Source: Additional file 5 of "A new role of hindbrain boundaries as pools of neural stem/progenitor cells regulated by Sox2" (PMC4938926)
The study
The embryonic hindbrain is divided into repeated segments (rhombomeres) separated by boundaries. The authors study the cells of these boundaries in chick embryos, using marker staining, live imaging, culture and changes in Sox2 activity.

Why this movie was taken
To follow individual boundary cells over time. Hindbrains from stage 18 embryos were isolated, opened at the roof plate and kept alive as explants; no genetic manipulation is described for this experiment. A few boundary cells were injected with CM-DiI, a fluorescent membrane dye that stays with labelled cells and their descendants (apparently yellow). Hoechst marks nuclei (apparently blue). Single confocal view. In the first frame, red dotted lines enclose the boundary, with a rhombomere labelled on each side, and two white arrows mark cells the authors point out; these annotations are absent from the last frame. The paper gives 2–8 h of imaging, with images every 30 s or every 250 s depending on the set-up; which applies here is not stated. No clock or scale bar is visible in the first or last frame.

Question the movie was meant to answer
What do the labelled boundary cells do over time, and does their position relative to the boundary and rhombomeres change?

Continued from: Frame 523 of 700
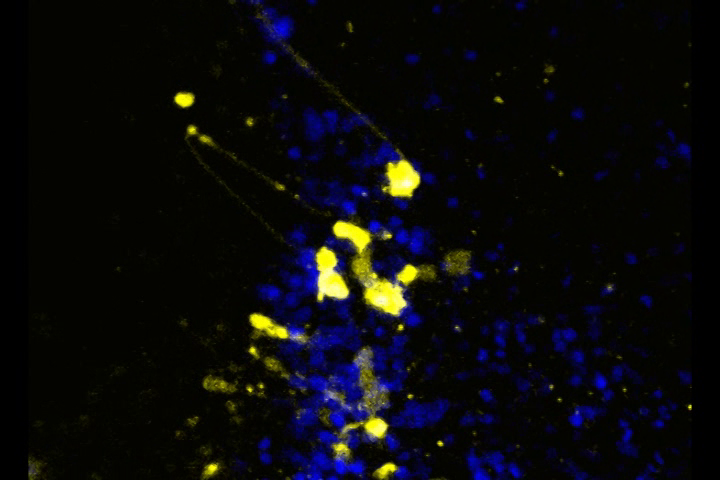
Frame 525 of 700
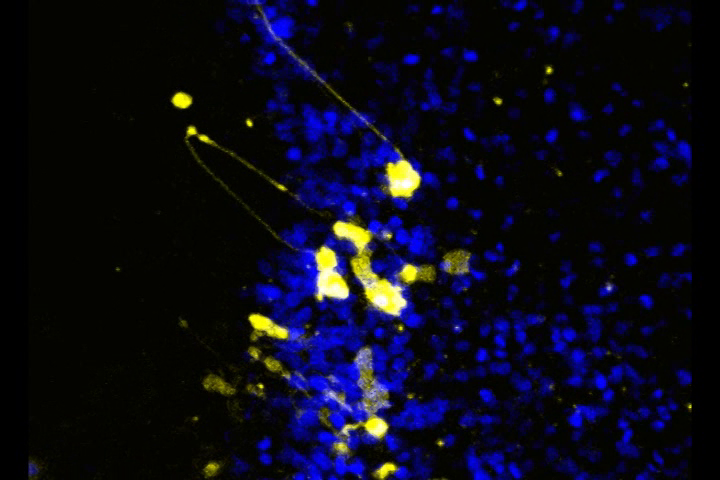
The boundary cells do not move, divide or send anything out over this interval; they are only seen more clearly. Hoechst nuclei and fine CM-DiI processes sharpen together in a single step, whereas earlier focal shifts tended to trade one for the other, so this is more likely a change in acquisition than in depth.

The clearer view strengthens the anatomy. Both limbs of the hairpin are continuous, with the outer one traceable to near the stalked cell, which argues against degeneration. The pale segment between the large and short boundary cells now has its own outline and a narrow neck at the short cell, so it may be a weakly labelled third cell, not simply the large cell's tapered end as I assumed.

A second pale body touches the bright inner lobe on the side of the first emigrant, with an unlabelled gap before the emigrant itself. No thread crosses that gap even now, which supports detachment, although a link outside this plane remains possible.

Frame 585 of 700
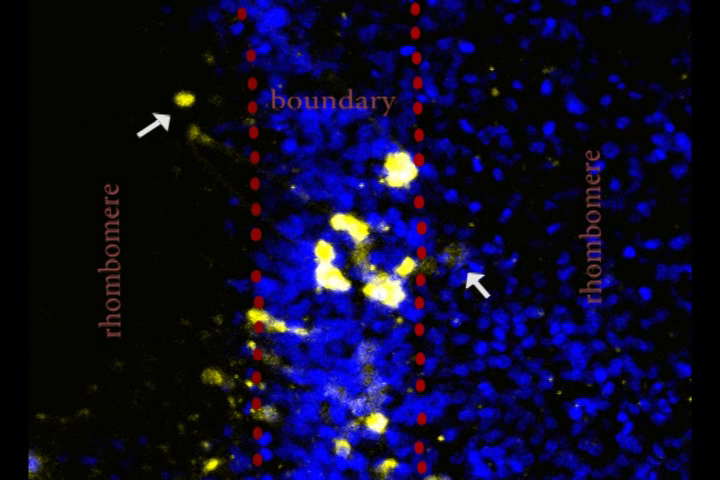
Two arrowed bodies that began as parts of profiles within or straddling the boundary now lie in the rhombomeres on either side, while most strongly labelled cells remain inside. The redrawn border has moved by about as much as the boundary nuclei, so it supports both exits. The faint cell that ran out lower down, which carries no arrow, also lies outside it.

The cells hold position, but their processes are active. The bead nearer the boundary slides two to three nuclear diameters farther down the hairpin's returning limb while nuclei stay still, which indicates transport of membrane or cytoplasm along the fibre. Later the hairpin and upper long process fade in place as nuclei fill the boundary, so that fading is probably a depth change, not retraction.

The first emigrant fades with the pale body beside the inner lobe, so both probably occupy a similar layer. The pale segment between the large and short cells also fades while those two persist, in keeping with a thinner, separate cell or an interposed process. The lower border cell again shows an inward extension among the boundary nuclei, which strengthens the idea that it remains anchored there.

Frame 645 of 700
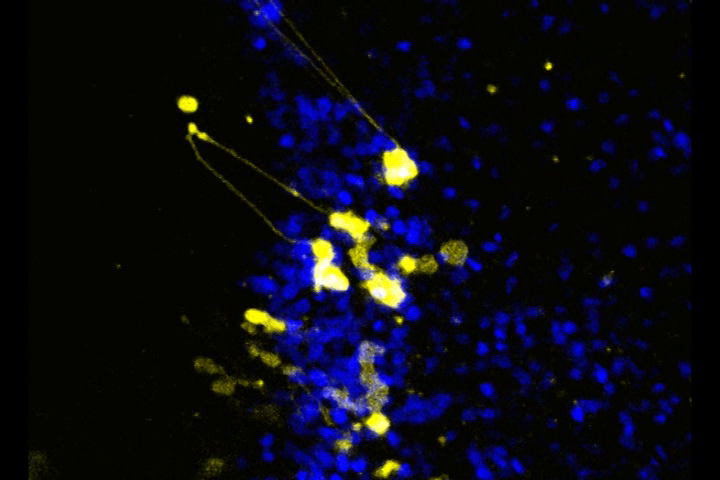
The faint emigrant outside the lower border resolves into two bodies, which may be a division or two labelled cells separating. It first appears compact, then broadens into two lobes side by side with a waist between them. These separate into two rounded bodies, and the outer one then becomes tapered and moves a little farther out. Together they cover about the same area as before. That would fit cytokinesis, but no condensed or paired Hoechst nuclei are seen, and a second faint body had earlier come to lie alongside, so sliding apart is as plausible. Focus changes at the start. A beaded strand still links the inner body toward the boundary.

Most boundary cells stay where they were. The hairpin and upper fine processes return along their old paths as nuclei thin out, reversing the previous fading, so that was a depth effect. The hairpin's two limbs approach different boundary cells, so the looped process may link two cells or be two fibres running together; contact is unproven. The upper large cell's process, which lately ran as one line, again separates into two fine strands.

The first emigrant becomes a round, sharply outlined body wider than nearby nuclei, which favours a whole cell over a thin fragment. Hoechst overlaps only its edge, so its nucleus remains unproven.

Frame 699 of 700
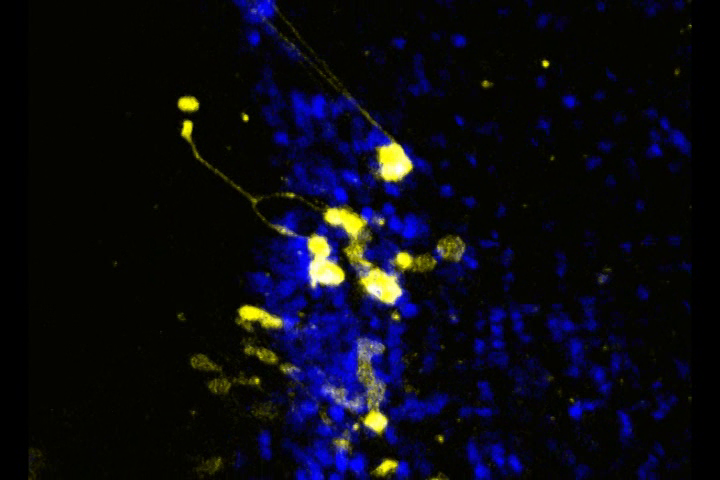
The two limbs of the hairpin zip together, so that a single shaft now forks near the boundary, with one arm curving toward the stalked cell and the other toward the short boundary cell. The join happens early, between two successive images; the new shaft is bowed at first, then straightens, and the fork afterwards only drifts with the tissue. The old separate paths are empty, and the limbs have moved sideways, which refocusing alone would not explain. Adhesion between membranes, competing with tension along the limbs, is probable; cultured olfactory axons zip by this balance (PMC5478281). This fits two adhering fibres better than one stretched tether, but a folded process could also zip up. The beads near the bend gather into one terminal swelling beside the freed body, with no visible bridge.

The two arrowed bodies make no clear independent advance. Of the faint pair outside the lower border, the outer keeps a tapered tail pointing back toward its partner, and both remain outside. The movie therefore ends with most strongly labelled cells still in the boundary, one arrowed body displaced into each rhombomere, and a faint pair in one of them whose origin by division is unproven.

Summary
Hindbrain boundary cells form a crowded neuroepithelial strip between rhombomeres. Here most strongly CM-DiI-labelled cells stayed in it, while a few sent out bodies or processes. Times are frame numbers. A new image appears about every five frames, some 120 in all, so 250 s spacing (about 8 h) fits the stated range better than 30 s (about 1 h). The opening view was held, then blank (around 91). By 161 the border-straddling profile had pushed its outer lobe further into one rhombomere; it rounded and lost its thread by about 221. The stalked cell's swelling detached at about 221 but crossed the opposite border only around 321–331. The remaining thread lengthened, branched, partly collapsed and folded into a hairpin (305–385). A lower border cell extended a swelling (305–335), then drew it back (365–415). A faint cell crossed the same border and ran far out (361–381), then came partly back. Tissue drift stretched the hairpin (about 385–481), beads moved along it (501–551), and its limbs zipped into a forked shaft (647–651). The faint emigrant resolved into two bodies (601–627). No division was proven, and Hoechst changes mostly tracked focus or acquisition.

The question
The movie answers this partly. Labelled boundary profiles do change position relative to neighbouring nuclei: the two arrowed bodies end in opposite rhombomeres, and an unarrowed faint body also leaves. The first arrowed lobe began mostly outside; it advanced about three nuclear diameters at most and ended about one beyond its start. The opposite body crossed more convincingly, moving four to five nuclear diameters in about two to four images, but its later separation is mainly tissue drift. The faint body went from well inside the border to seven or eight nuclear diameters beyond it, ending about four beyond. Border nuclei and the redrawn border moved together, so these exits are not made by the drawing. None of the bodies has a proven nucleus, so whole-cell emigration is likely, not established. In other work, chick boundary progenitors supply cells to rhombomeres (PMC6141497, PMC10911165). This movie does not show whether these cells differentiate or how often boundary cells leave.

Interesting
1. The hairpin's limbs join into a forked shaft within one image step, approaching two boundary cells. This could be adhesion between neurites, as in cultured axons (PMC5478281), or a folded process zipping up. The joining is fairly certain, its cause is not. Label the two cells differently, image rapidly in three dimensions, and block adhesion molecules such as NCAM or L1.

2. Departures can be reversed and may be followed by division. The lower border cell's swelling went out and returned, the faint emigrant came halfway back, and its later split could be cytokinesis or two cells sliding apart. I am fairly sure of the movements and unsure of division. Combine membrane and histone reporters with Eph–ephrin or myosin inhibition.

3. The hairpin bend, freed body and a nearby speck stayed nearly fixed while the tissue drifted (about 385–481); the speck held its place sideways throughout. They may be anchored to a surface layer or matrix, so process lengthening could be mechanical. I am fairly sure of the differential motion and unsure of the anchor. Image depth stacks with laminin staining, and cut the shaft by laser to test for recoil.

